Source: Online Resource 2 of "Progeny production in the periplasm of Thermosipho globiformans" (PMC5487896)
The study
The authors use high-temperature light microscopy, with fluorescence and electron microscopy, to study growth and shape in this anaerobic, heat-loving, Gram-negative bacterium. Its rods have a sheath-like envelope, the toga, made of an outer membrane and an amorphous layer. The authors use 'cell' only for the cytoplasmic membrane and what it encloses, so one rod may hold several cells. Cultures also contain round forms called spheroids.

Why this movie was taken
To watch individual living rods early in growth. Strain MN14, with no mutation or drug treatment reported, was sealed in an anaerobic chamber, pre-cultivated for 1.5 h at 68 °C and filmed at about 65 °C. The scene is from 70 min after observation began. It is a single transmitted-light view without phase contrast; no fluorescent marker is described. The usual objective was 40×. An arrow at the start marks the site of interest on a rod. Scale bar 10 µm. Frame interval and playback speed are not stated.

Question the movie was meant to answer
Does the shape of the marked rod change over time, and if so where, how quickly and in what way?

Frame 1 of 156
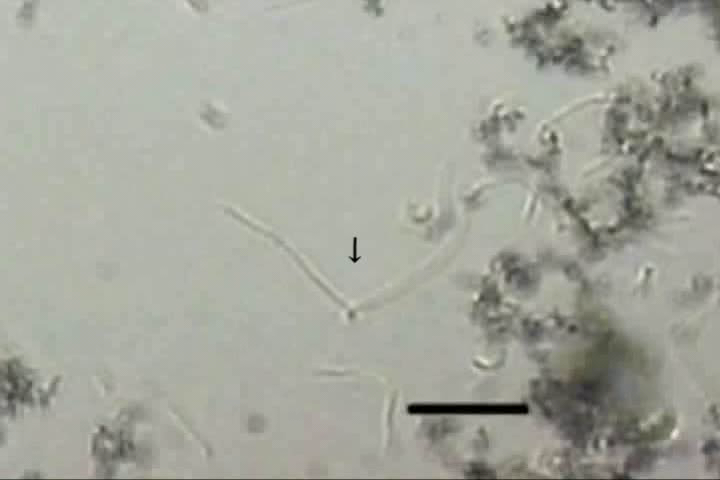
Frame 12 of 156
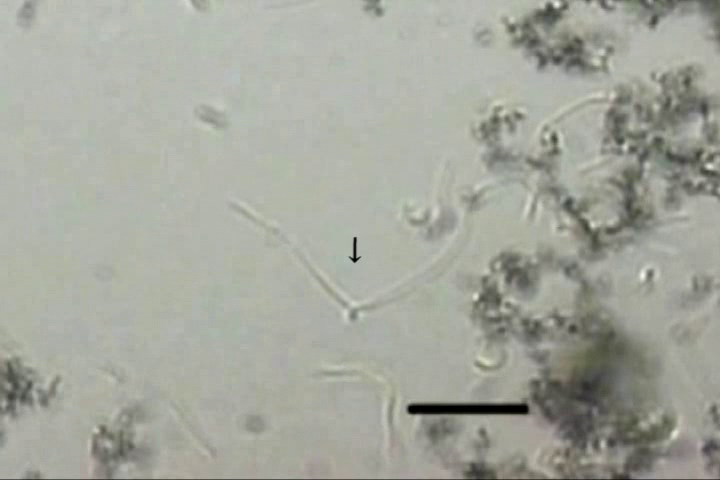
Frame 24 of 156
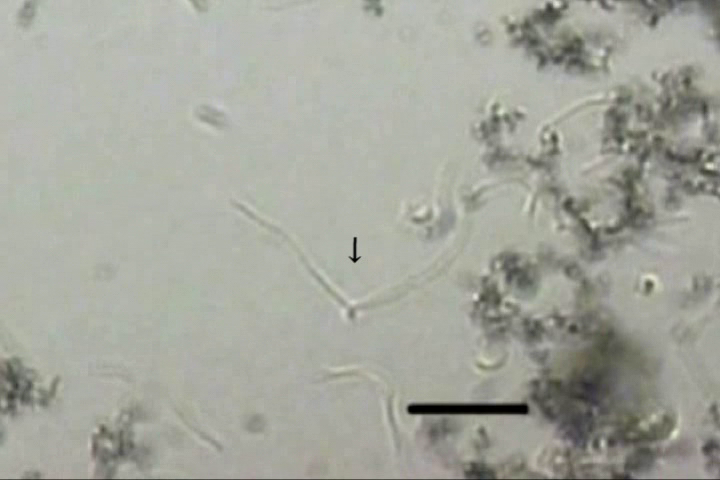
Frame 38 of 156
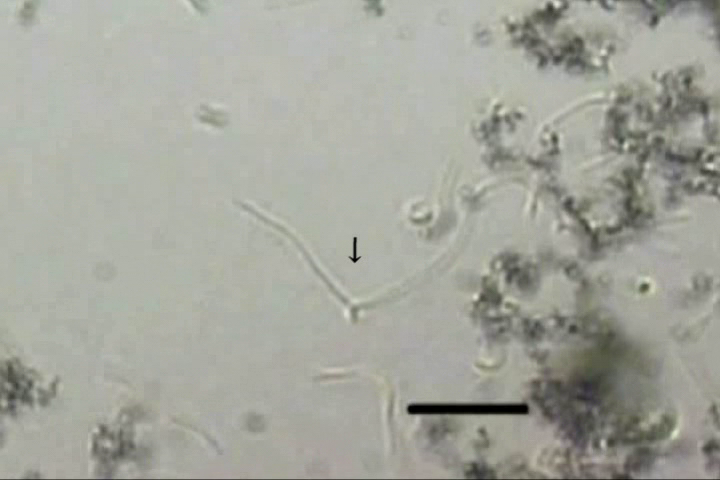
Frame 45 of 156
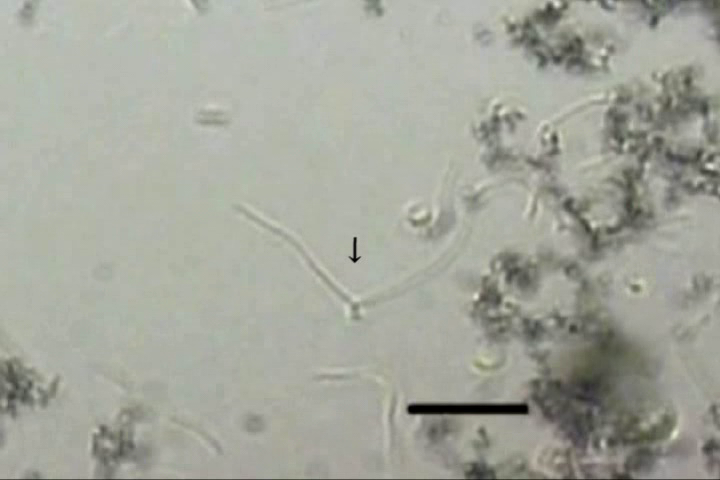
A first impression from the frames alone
The arm shortens while the body grows, mostly on the side next to the body. Seen: the arm's contour falls from about 14 to 11 µm, mostly between the vertex and the lasting curve, while the nearby bent rod does not shorten. Inference: rod envelope, and perhaps cytoplasm, is drawn into the body. With an assumed rod width of 0.5 µm, the lost 3 µm of cylinder has about the surface area (4-5 µm²) and volume (0.6 µm³) of a 1.1 µm sphere (3.8 µm² and 0.7 µm³). The sizes therefore allow transfer but cannot tell membrane supply from contents supply. A rod losing length to a side body would be conversion of shape, not simple growth.

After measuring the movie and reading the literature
Rod arm shortens beside its growing balloon
In one filmed rod of a heat-loving bacterium, the clearer arm lost about a fifth of its visible length, mostly next to a growing side balloon, which suggests but does not prove that the rod is being used up to make the sphere.

The tests that would settle this, three-dimensional length and marks on the membrane or toga, cannot be run on this file. One test I could run came out against the reading: of three shape models, loss at the balloon end fitted best at only 3 of 19 time points, and compression along the arm, as tilt would give, fitted best at 16. The differences are mostly under half a pixel, but they lower my confidence.

Thermosipho globiformans rods can become round spheroids. The source paper describes the outer membrane ballooning out and cells moving in. In this movie a body grows at the bend of a V-shaped rod, and the first reader saw the clearer arm shorten.

The shortening is there in one of one measurable arms. Vertex-to-tip length falls from 13.75 to 11.17 µm over 50 time points. Measured from the arm's lasting curve, the balloon side falls from 9.1 to 6.6 µm while the tip side shows no trend. Most of the loss falls in frames 32 to 98, when the body area also rises most. Debris drift is about one pixel. The second arm could not be measured and the bent-rod control was poor.

Is it real length or a tilted arm? Tilt needs about 6 µm of depth between vertex and curve. The spacing of the arm's bright and dark lines, which widens visibly in the blurred second arm and later at this arm's tip, stays narrow at three sites along that stretch. Tilt should also shorten the tip side. So I put real shortening near the body at about 0.6 and tilt at about 0.25; the late tip loss is probably partly blur.

In the one other movie opened, a single rod of about 4.8 µm largely disappears as its balloon forms, and the whole object stays near 3 µm. This agrees with rods being used up but does not show from which side.

What moves into the body, envelope or contents, is untested. The first reader's area and volume sums allow either and test neither. The paper reports cell translocation but no shortening, and its scheme keeps the rod's length; I opened all six figures. The nearest opened paper shows the rod remainder shrinking as a bleb grows in penicillin-treated Vibrio cholerae. What is left as new is modest: an apparent drug-free example in a toga-bearing bacterium, with more loss on the balloon side, in one arm.

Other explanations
1. Arm tilting out of the focal plane (about 0.25, as main cause). For: axial-compression fit best in 16 of 19; the tip blurs after f71; the vertex moves about 32 px up the image. Against: 9.1 to 6.6 µm needs about 44° and about 6 µm of depth between vertex and curve, yet rail spacing stays 5-7 px at all three proximal sites while known blur gives 7.5-11.5 px. Tilt also predicts tip-curve falling about 20%, which is not seen, though that length is noisy. Tip tilt alone is likely and explains part of the late loss.
2. Whole-rod contraction, elastic or by turgor loss (about 0.1). For: axial compression fits well. Against: tip-curve shows no trend; gradual; isotropic shrinkage loses to truncation in 17 of 19.
3. Curve migrating along the rod: cannot explain falling total length; could mislocate the loss.
4. Arm sliding behind the body (about 0.03): the body hangs below the vertex.
5. Tracing or drift artefact (about 0.02): drift at most 1.2 px against about 30 px.

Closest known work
Nearest: PMC4401780 (opened), penicillin-treated Vibrio cholerae: 'As blebs became large, the remainder of the cell became smaller, until only the poles of the original cell structure remained', then the poles were assimilated. Same: a side bleb grows while the rod is used up. Differs: antibiotic-induced, no toga, no shape landmark. What is left as new: an apparent, drug-free example in a toga-bearing bacterium with loss greater on the balloon side, in one arm.
PMC10272550 (opened), B. subtilis L-form escape by bulging, and PMC7991099 (opened), E. coli L-form conversion: related; the passages read give no arm shortening.
PMC5487896 (source, opened): cell translocation, no shortening.
Kuwabara 2011, Kuwabara & Igarashi 2012 and Ranjit & Noll 2016 did not come up in searches and were not read.

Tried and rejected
My first claim that rigid overlay favours vertex-end loss compared it only with isotropic shrinkage; adding an axial-compression model reversed the ranking in 16 of 19, so the claim was narrowed. Tip detection broke at f12 and f19 and the curve detector jumped at f152; both were fixed in a check. First body mask unstable, replaced in a check. Right-arm trace jumped to debris. Bent-rod control window widened, but its endpoint detection failed. Scale-bar detection failed in checks and was wrong; fixed in a check. Membrane budget rejected as evidence. Ten searches (with two further queries not needed) is incorrect: eight were run, and none returned a Thermotogales report of rod shortening.

